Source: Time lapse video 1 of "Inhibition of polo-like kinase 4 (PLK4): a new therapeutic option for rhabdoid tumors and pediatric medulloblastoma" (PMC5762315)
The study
The authors test CFI-400945, a small-molecule inhibitor of polo-like kinase 4 (PLK4), a regulator of centriole duplication, on rhabdoid tumour and paediatric medulloblastoma cell lines and on xenografts in mice.

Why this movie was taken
It is one of a pair comparing MON cells, a human line from an abdominal rhabdoid tumour, in 0.1% DMSO (control) or 100 nM CFI-400945. This one is most probably the DMSO control, judging mainly from the file order and the order of the caption; no label in the frames confirms it. The cells were plated in a glass-bottom dish, grown overnight, and imaged from immediately after the treatment medium was added, at 37°C and 5% CO2. Single panel, greyscale brightfield, 20X, no fluorescent marker. One image every 6 min for 48 h. No clock or scale bar is visible.

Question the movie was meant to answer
How do the shape, size, attachment to the dish and division of individual cells behave over 48 h in this condition?

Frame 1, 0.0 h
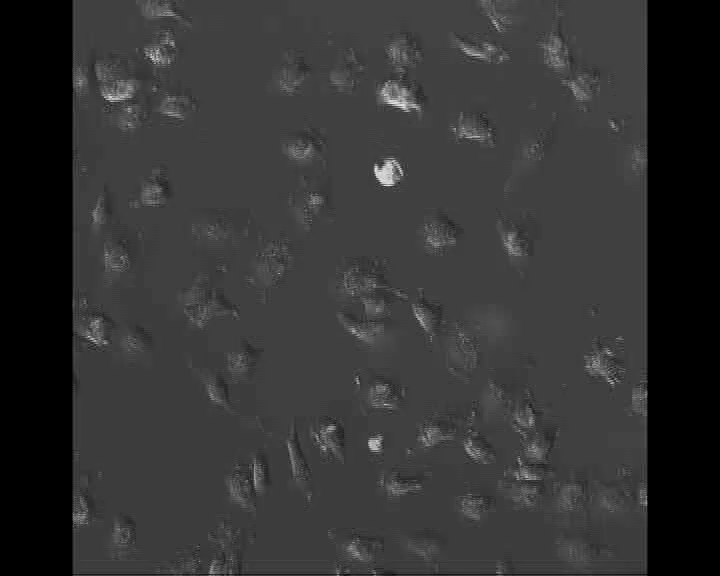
MON cells, from a human abdominal rhabdoid tumour, grow as single adherent cells that grip the glass through integrin adhesions and spread by pushing out actin-driven protrusions. To divide, such a cell normally loosens most of its adhesions, rounds up under cortical tension, separates its chromosomes on a spindle, pinches in two and respreads. PLK4 acts upstream of this: it licenses one new centriole beside each old one per cycle, so that two centrosomes organise a bipolar spindle. Disturbing it can produce abnormal spindles, failed cytokinesis and oversized polyploid cells. This movie is probably the vehicle control, so it should show the baseline cycle of rounding, division and respreading against which the drug is judged; centrioles themselves cannot be seen in brightfield.

After a night of attachment, the population is sparse and mostly in interphase: nearly all cells lie flat and low in contrast, some broad and polygonal, others spindle-shaped with thin tails, with plenty of bare glass between them. One cell in the upper centre is round and strongly refractile, so it has drawn up from the glass; it may be in mitosis, but a dying or poorly attached cell would look the same until it divides or fails to. A smaller bright body lower down is more likely a shrunken dead cell or fragment.

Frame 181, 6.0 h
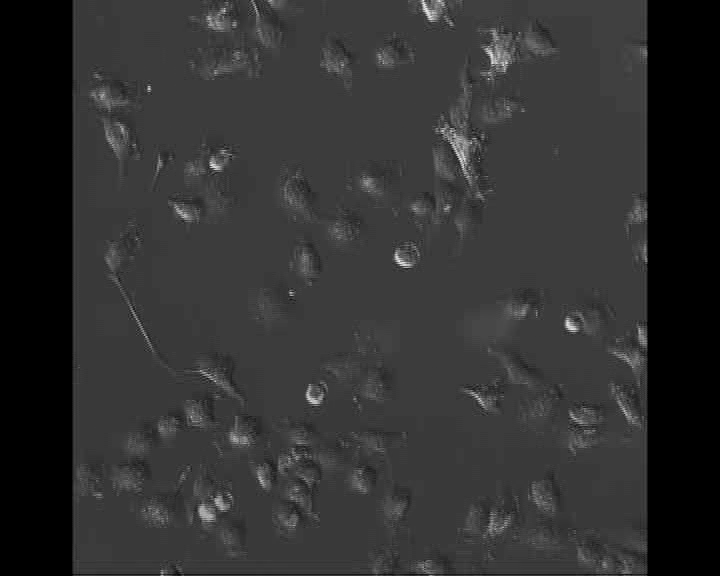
The MON cells are cycling and moving at once, and several divisions can be timed. To the right, a cell rounds up by 0.4 h, is a tight pair by 0.9 h and has flattened by about 1.0 h. In mid-field, another is round at 2.8–3.0 h, cleaves by 3.2 h and is two faint, flat cells by 3.4 h. Beneath the ragged-edged cell, a neighbour rounds at 4.3 h, is a pair by 4.9 h and has respread by about 5.6 h. About half an hour from rounding to cleavage fits a spindle that satisfies its checkpoint promptly. The round cell seen at the start does not divide: within about 20 minutes it flattens in one piece and becomes that bright, ragged, textured cell, so it was probably loosely attached or in late respreading.

Between divisions, cells rearrange substantially within an hour. The ragged cell changes from broad to fan-shaped to elongated, consistent with actin protrusion and myosin-driven contraction. From about 2.5 h, a cell on the left carries a thin process several cell lengths long that ends in a small, spiky foot. The foot makes a stretched, adherent process likelier than a cytokinetic bridge.

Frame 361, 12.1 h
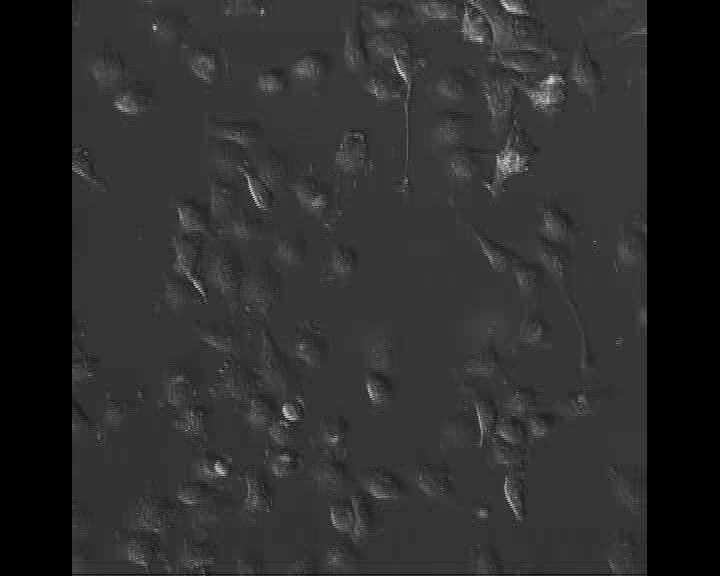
A MON cell enters mitosis while still tethered by its long process. The cell at the lower end of the strand is a smooth sphere by 7.4 h, yet the strand still ties it to a small, spiky foot on the glass, as retraction fibres do in other rounding cells (PMC7614879). The strand thins and parts at about 7.9 h, the cell is a tight pair at 8.0 h, and its daughters are flattening by 8.2 h. The strand was therefore one cell's adherent process, not an uncut bridge, and the foot it leaves behind persists for a while as a small, slender fragment or process.

Other divisions are as quick. The round cell in mid-field at 6 h cleaves by 6.4 h and has flattened by about 6.7 h; another, round by 7.9 h, is a pair at 8.3 h. Near the top, one cell's thin extension lengthens between 11 and 12 h: its small foot advances while the body hardly moves, favouring active protrusion over a dragged tail. The ragged cell, by contrast, repeatedly reshapes its body while its foot stays nearly fixed from 8 h, probably held by persistent adhesions.

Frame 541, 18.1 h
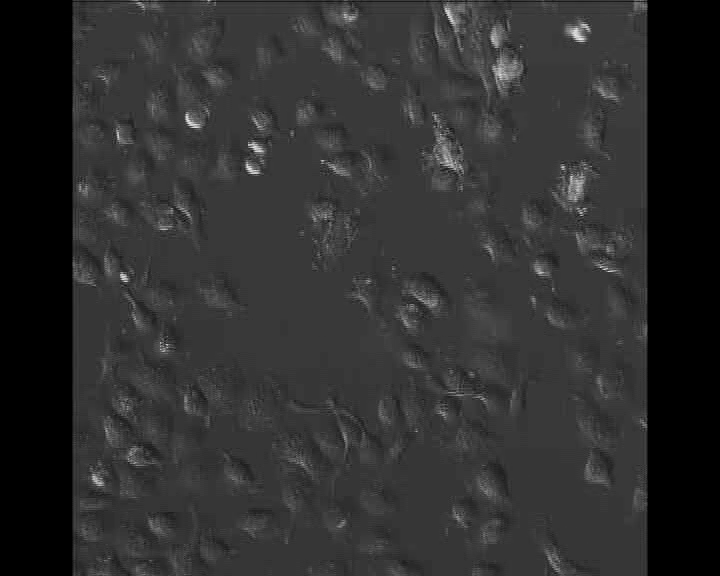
MON cells keep cycling through rounding, cytokinesis and readhesion, and flat cells now fill more of the field, consistent with proliferation plus immigration. The cell with the long extension rounds for division: its process thins from 13.3 h and parts by 13.7 h as the body becomes a sphere, leaving a small, spiky remnant on the glass. The sphere splits at 14.0 h and both daughters are flat by 14.3 h. A third small body beside them at 14 h lies where the remnant was and ends against one daughter, so the division is most probably two-way rather than multipolar.

Sisters do not always readhere together. A cell round from 13.6 h splits at 14.2 h and another, round from 14.0 h, splits at 14.6 h. In each case one daughter flattens within minutes while the other stays a small, round body, until about 15.4 h and 16.1 h. These are delays in readhesion, not slow mitoses. At upper right a further cell rounds by 17.5 h and splits at 18.0 h.

The ragged cell moves away from its former foothold by 15 h, so those adhesions were not permanent. A second bright, textured cell above it migrates the other way, and the two separate while spreading and contracting, with neither visibly dividing.

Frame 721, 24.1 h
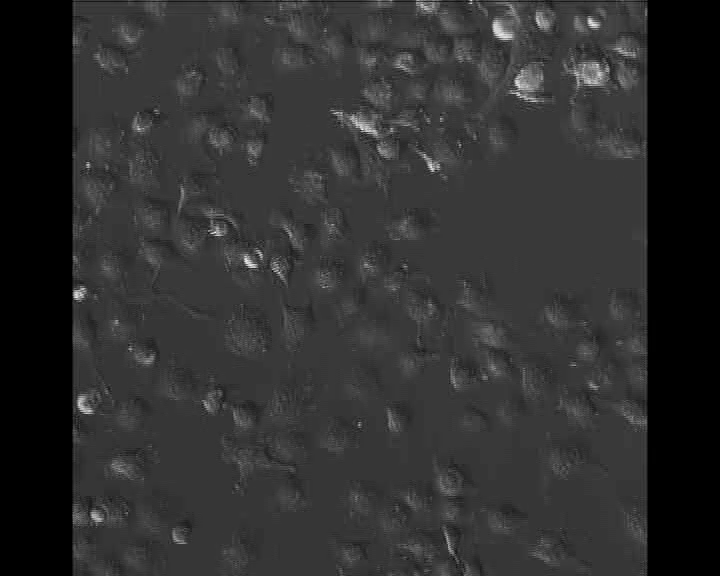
The MON cells remain highly motile and keep dividing. The tight pair at 18 h is gone by 19 h. A flat cell below mid-field rounds at 21.8 h, cleaves at 22.4 h, and both daughters are flat by 22.5 h, so adhesion can return within minutes. The round bodies clustered near the top at 22 h are two adjacent cells dividing in turn: the first, round from about 21.4 h, is double at 22.1 h, and the second, round from 21.9 h, at 22.3 h. They flatten gradually over the next hour, so no multipolar division is needed. The cell that split near the upper edge at 18.0 h leaves unequal sisters: one spreads by 18.2 h, while the other stays round and bright to 24.1 h. That sister has either failed to readhere or arrested after cytokinesis; death is not excluded.

Migration also redistributes the population: cells fill the former central gap while a large bare area opens to its right. Two large, textured cells end up side by side as one migrates toward the other, with neither dividing. A third sends out a long, thick process by 21 h; its bright tip is last seen at about 22.1 h and the process is gone by 22.3 h, so it was withdrawn or its tip tore off.

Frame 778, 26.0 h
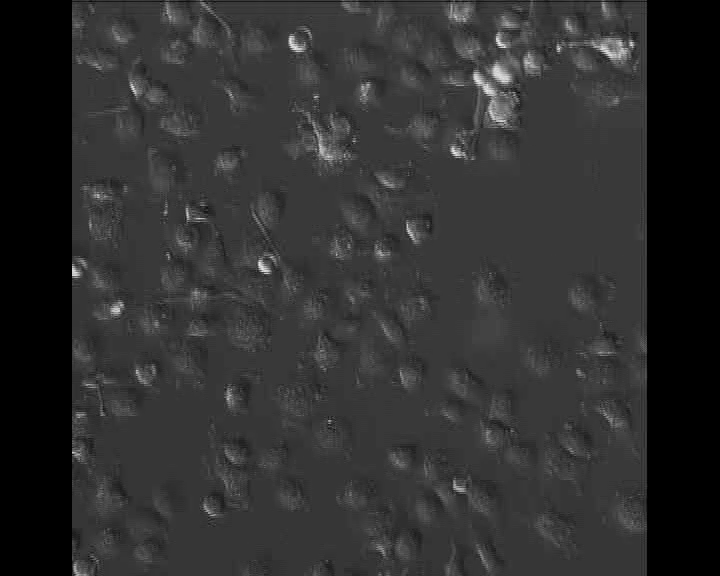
Two or three MON cells go through mitosis closely enough here to time it. In the lower right-centre, a flat cell rounds up between 24.4 and 24.7 h, stays round to about 25.5 h, and is a tight pair by 25.7 h. By 26.0 h the pair has lost its form, with one small bright cell left among flatter neighbours, so respreading has probably begun. Roughly an hour from rounding to cleavage fits a spindle that satisfies its checkpoint promptly. At lower left, a cell round by 24.9 h is a pair at 25.5 h, a little faster. A round cell among the bright bodies near the top also appears as a pair by 25.7 h. Another, beside the thick process under that group, rounds by 25.0 h and becomes lobed by 25.9 h, possibly as it leaves mitosis. A further cell near the top edge rounds at about 25.8 h.

Against that timing, the left-centre round body, present throughout these two hours, is probably delayed, arrested or dead. The daughter near the upper edge, round since 18 h, finally loses its bright, round outline by about 25.7 h, so it was probably slow to readhere rather than dead. The large textured cells keep contracting and extending without dividing.

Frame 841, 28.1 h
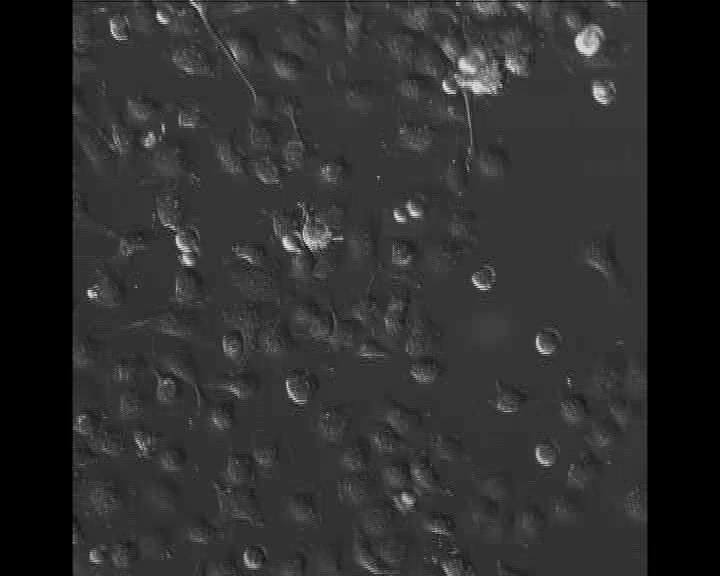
Several more MON divisions can be followed, and their timing resembles the earlier ones. In mid-field, two cells round up by 26.7 h and each is a tight pair by 27.4 h. Near the top edge, the cell that rounded at about 25.8 h elongates at 26.8 h, is a clear pair at 26.9 h, and its daughters are flat by about 27.4 h. Rounding to cleavage again takes about an hour or less. Exit varies more: the lower mid-field pair has largely lost its rounded form by 28.1 h, while the upper daughters stay close and refractile, probably still readhering.

Just below that upper pair, a cell round from about 26.1 h becomes lobed at 26.7 h, is two small bodies at 26.8 h, and two flatter cells occupy its place by 27.3 h. It therefore probably divided, with its cortex blebbing as tension relaxed. The cell beside the thick process passes through a similar lobed stage and is flat by 26.3 h, a little over an hour after rounding, though two daughters cannot be made out.

At upper right, a large cell withdraws its long process and is round by 28.1 h, consistent with mitotic entry, though detachment is possible. The forked textured cell retracts, migrates past its neighbours and extends again without dividing.

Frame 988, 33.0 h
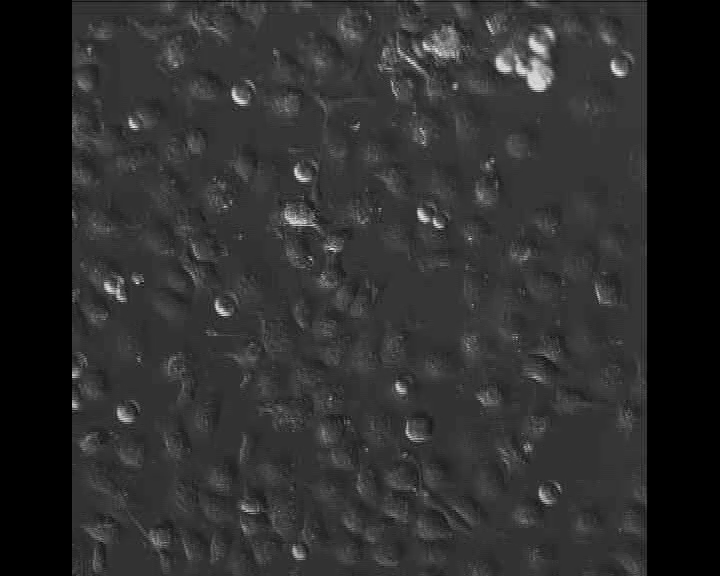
MON cells continue to proliferate and migrate: most rounded cells in the former bare area leave their places within about an hour, and flat cells now occupy much of that gap. In mid-field, a large, round cell splits at about 28.8 h into two bodies, one slightly smaller, then blebs strongly at 28.9 h, which makes it look like several small bodies. It has flattened by 29.1 h. This reads as a two-way cleavage with a turbulent exit, not a multipolar division. A neighbour rounds alongside at 28.8 h, is a pair at 29.3 h and is flat by about 29.5 h.

Some rounded cells do not recover quickly. The upper daughters I called readhering stay bright and side by side to 33.0 h, over five hours after cleavage, so their readhesion has stalled. Another cell rounds against them by about 30.2 h, becomes lobed at 31.4 h and flattens by 31.8 h, leaving the pair as before. The large upper-right cell blebs vigorously at 28.5–29.1 h, is a compact sphere by 29.5 h and reaches a cluster of bright, round cells by about 32.2 h without visibly splitting. Failed mitotic exit, weak attachment or death is likelier than a normal mitosis.

The process below the top cluster breaks or retracts by 30.6 h. The upper-left one lengthens until then and is gone by 33.0 h.

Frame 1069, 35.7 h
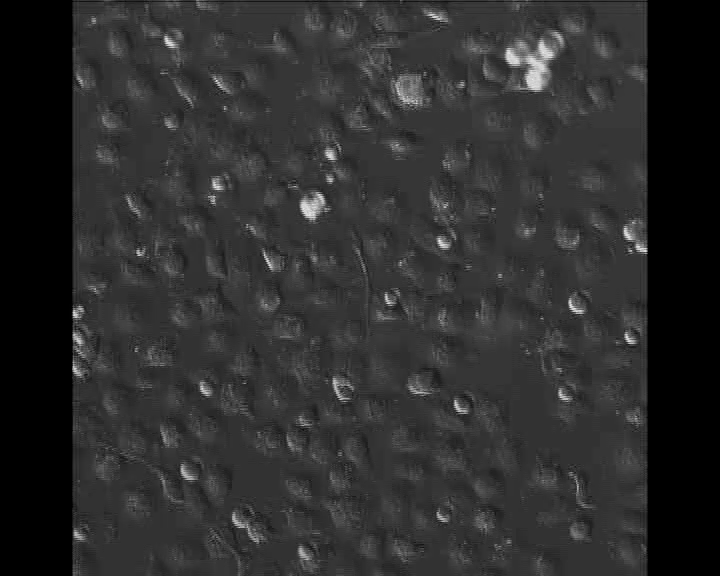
One of the large, textured MON cells, which have been migrating without dividing, probably dies in this interval. At 33.5 h it is still spread, with processes. By 33.9 h it has drawn up into a bright, ragged body, and it keeps shrinking into a compact sphere by 35.7 h. Its irregular, bleb-like outline suggests apoptotic contraction driven by actomyosin, though rounding for a disorderly mitosis is not excluded.

Nearby cells still divide normally. One to its lower right rounds after 33.9 h, is cleaving by 34.8 h and has flattened by 35.3 h. Another near the top edge is round at 34.4 and 34.8 h, a pair at 35.3 h, and no longer a bright pair at 35.7 h.

In the mid-field pair I called stalled, one member is no longer bright by 33.5 h, while the other stays round to 35.7 h, so at most one remains stalled. The upper-right cluster also stays refractile and compact, favouring arrest, death or weak attachment over mitosis. In mid-field, a thin process lengthens from 34.4 h.

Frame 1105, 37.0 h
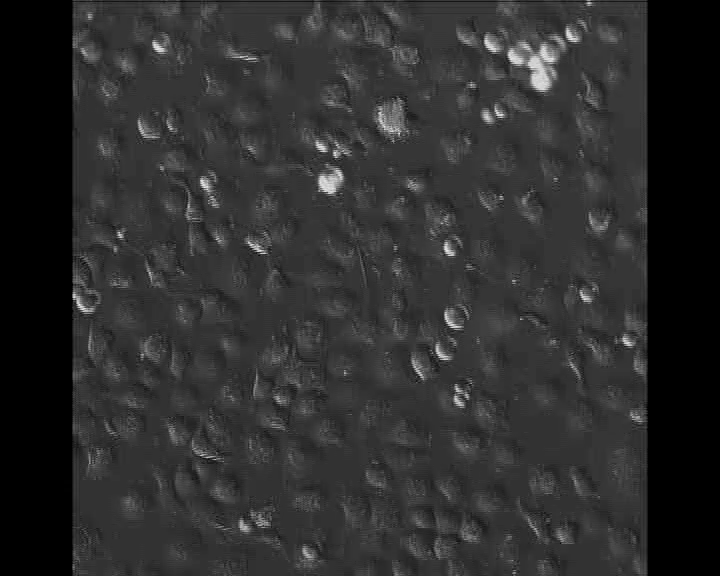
MON cells complete two well-resolved divisions here, and they spend different times rounded. Below the bright upper-right cluster, a cell still elongated at 36.4 h is compact by 36.6 h, round at 36.8 h and a tight pair by 37.0 h, so rounding to cleavage takes only about half an hour. In the lower right-centre, a cell already round at 35.7 h becomes a pair only by 36.8 h. Chromosome alignment and checkpoint release probably took longer in that cell. Just above it, two or three neighbours round up from about 36.4 h, consistent with mitotic entry, but none has split.

The textured cell that collapsed remains a compact sphere with small adjacent fragments and drifts by about its own width. About three hours without cleavage favours death with weak adhesion, though arrest remains possible. The other textured cell migrates undivided. New round bodies join the refractile upper-right cluster; at least one is a neighbour that rounded by 36.2 h, so that cluster is not simply dead cells accumulating.

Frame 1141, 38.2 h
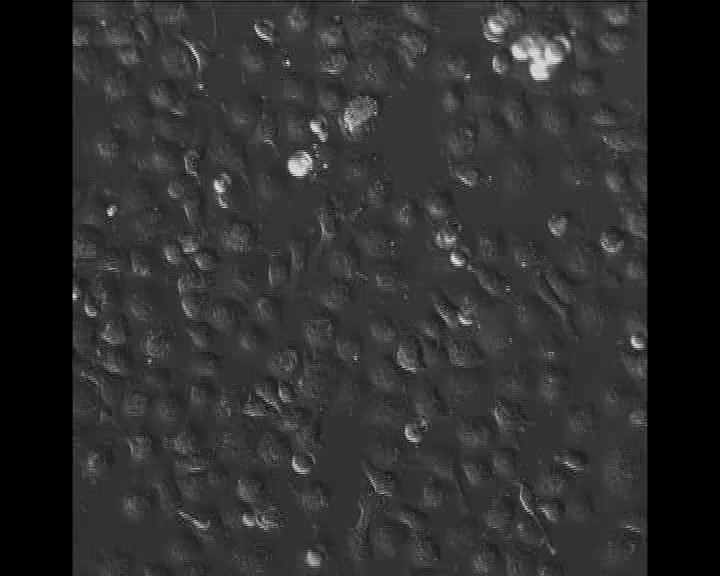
MON cells finish several divisions here, and their daughters readhere fast. The tight pairs seen at 37.0 h in the lower right-centre and below the upper-right cluster both lose their bright, rounded form by about 37.6 h, so cortical tension relaxes and adhesions reform within roughly half an hour. Two of the neighbours that began rounding near 36.4 h split almost together at about 37.5 h, again an hour after rounding; in each pair one daughter flattens within a few frames while its sister stays round slightly longer. The third member of that group stays compact without splitting. Cells at the left edge and upper left also become pairs, by 37.6 and 37.8 h, then flatten. Two others are round from 37.8 h, consistent with new mitotic entries.

The collapsed cell stays spherical, over four hours after it rounded, and drifts away from tiny fragments; this strengthens the case for death, with the fragments possibly apoptotic debris. The bright doublet to its left persists without respreading. The core of the upper-right cluster also stays refractile, while its outer members rearrange. The surviving textured cell migrates, still undivided, and opens bare glass behind it.

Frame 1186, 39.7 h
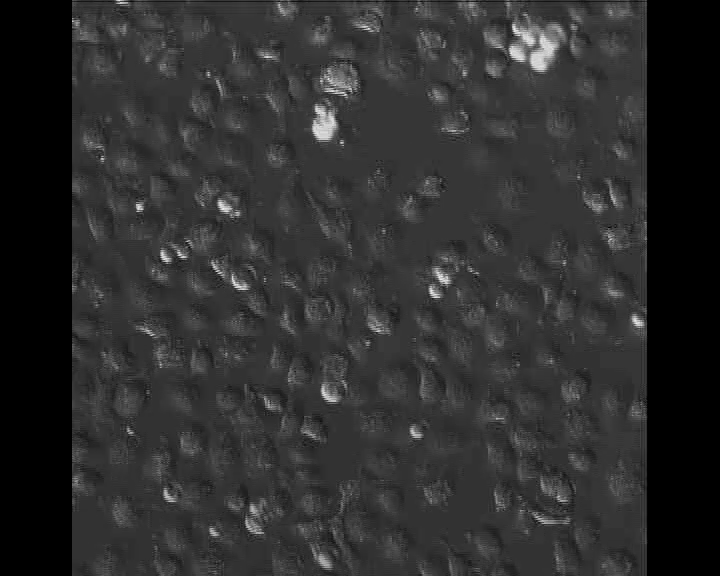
The collapsed MON cell is carried up against the surviving textured cell rather than recovering. Still an unsplit sphere more than five hours after rounding, it moves up by more than its own width, touches the small bright bodies beside that cell by 39.2 h, and then sits with them as one clump while the textured cell shifts slightly ahead. A dead cell with little adhesion could be towed by the migrating neighbour or by sticky debris; dying cells elsewhere are also engulfed by neighbours, but no uptake is visible here.

Division continues around it. At left-centre, a single round cell at 38.7 h is a tight pair by about 38.9 h and still refractile at 39.7 h, so respreading is slower than in the fastest earlier pairs. In the lower centre-left, a cell round to 38.7 h elongates by 38.9 h and has flattened by 39.2 h, probably after cleaving. Below mid-field, a cell curved around its neighbour at 38.9 h has probably contracted into the round body seen by 39.4 h; whether this is mitotic entry remains open. The upper-right cluster's core stays refractile.

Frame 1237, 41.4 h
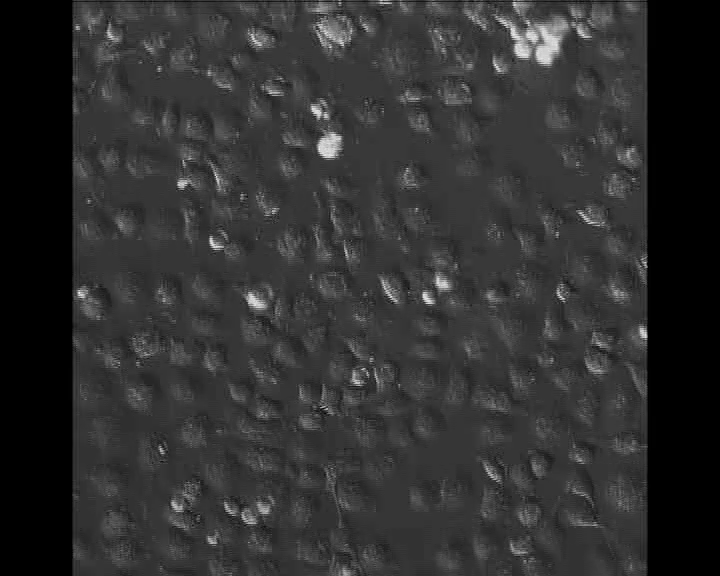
The surviving textured MON cell migrates out of the clump, leaving the collapsed cell behind. From 40.0 h it moves toward the upper edge, while the sphere and the small bright bodies stay put and then separate slightly. My towing suggestion is therefore weakened, and engulfment by this cell looks unlikely. The sphere has now gone more than seven hours without cleaving or respreading, which fits death.

Below mid-field, the cell that had curled around its neighbour proves to be mitotic: round since 39.4 h, it gives two compact bodies at about 40.7 h, and both have flattened by 41.6 h. At left-centre, the bright doublet that had persisted for hours lengthens and separates at 40.2–40.4 h and is replaced by flatter cells by 40.5 h, so it was slow to readhere, or divided late, rather than dead. The slow pair nearby loses its form over about the same time.

At lower left, three small round bodies sit together to 41.4 h. Two had already been rounded side by side for hours, and the third, a dimmer neighbour at first, becomes clearer beside them, so this is a gathering of neighbours, not a tripolar division. A smaller round cell below mid-field stays up to 40.5 h and flattens by 40.8 h without a visible split. The mid-field doublet and upper-right cluster remain refractile.

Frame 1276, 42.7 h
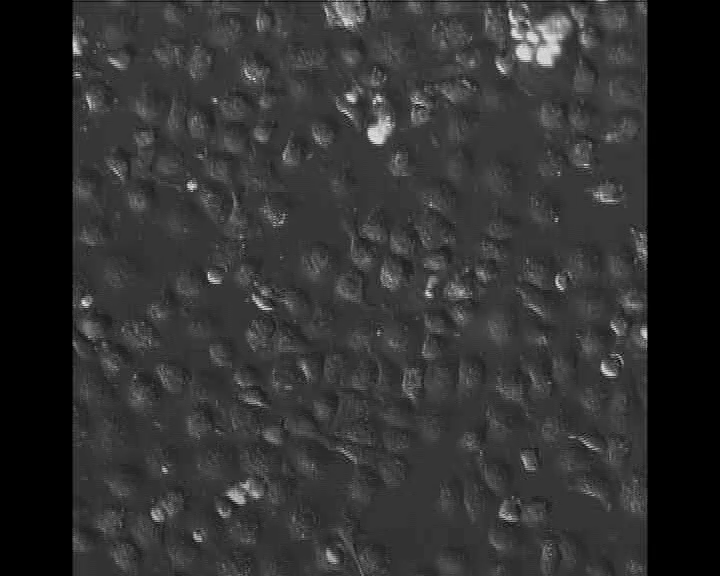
The collapsed MON cell is moving again, probably as cargo. Still unsplit after almost nine hours, the sphere shifts by about two of its own widths, and the small bright bodies spread out beside it around what looks like a faint, flat cell. Sticking to that cell would explain their joint movement, so towing becomes plausible again with a different carrier. By 42.7 h the sphere looks lobed, which could be overlap with debris or further breakdown.

A bright cell at left-centre becomes two-lobed by 41.8 h and a clear pair by 42.2 h, then begins to flatten. The mid-field doublet, refractile until 42.0 h, gives way by 42.7 h to a narrow bright cell beside a flatter one, so at least one member was probably slow to readhere rather than dead. The three lower-left bodies stay rounded. Two have probably been up since about 35.5 h, far longer than a normal mitosis, so arrest, weak attachment or death is likelier than a slow division. Near the right edge, a cell rounds by 42.2 h, consistent with mitotic entry.

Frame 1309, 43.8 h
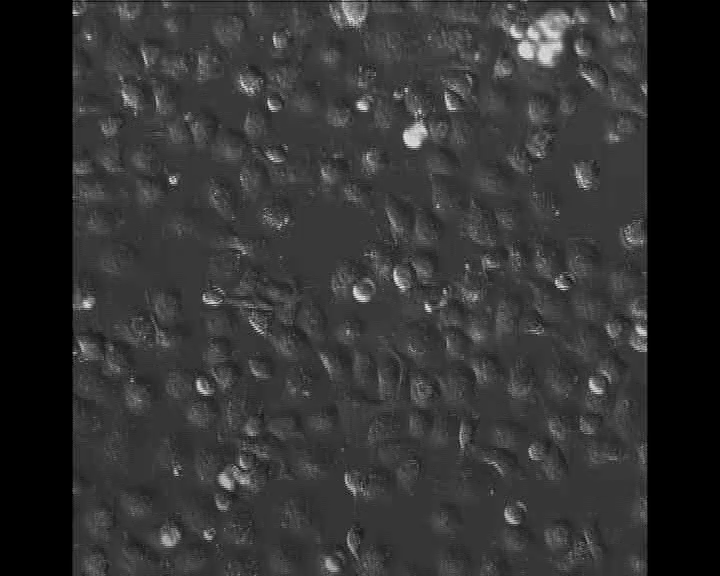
Several MON cells enter mitosis here, but none of those I can follow has clearly cleaved. In mid-field, a flat cell pulls into an angular shape by 42.8 h and is a smooth sphere by 43.0 h. Rounding within about 20 minutes fits fast adhesion loss and rising cortical tension. It then stays round for about 50 minutes, still within the earlier range for spindle assembly and checkpoint release. A left-centre cell follows the same sequence, round by 43.2 h, and the neighbour of the mid-field cell is compacting by 43.8 h. The cell near the right edge is still single more than 1.5 h after rounding, so its mitosis is slow if it is mitotic.

The collapsed cell, unsplit after about ten hours, shifts sideways while one small bright body lags behind, so they do not all share one carrier. It looks compact again by 43.8 h, making overlap with debris likelier than breakdown for its earlier lobes. The lower-left group partly dims and rearranges, suggesting that some members are finally readhering.

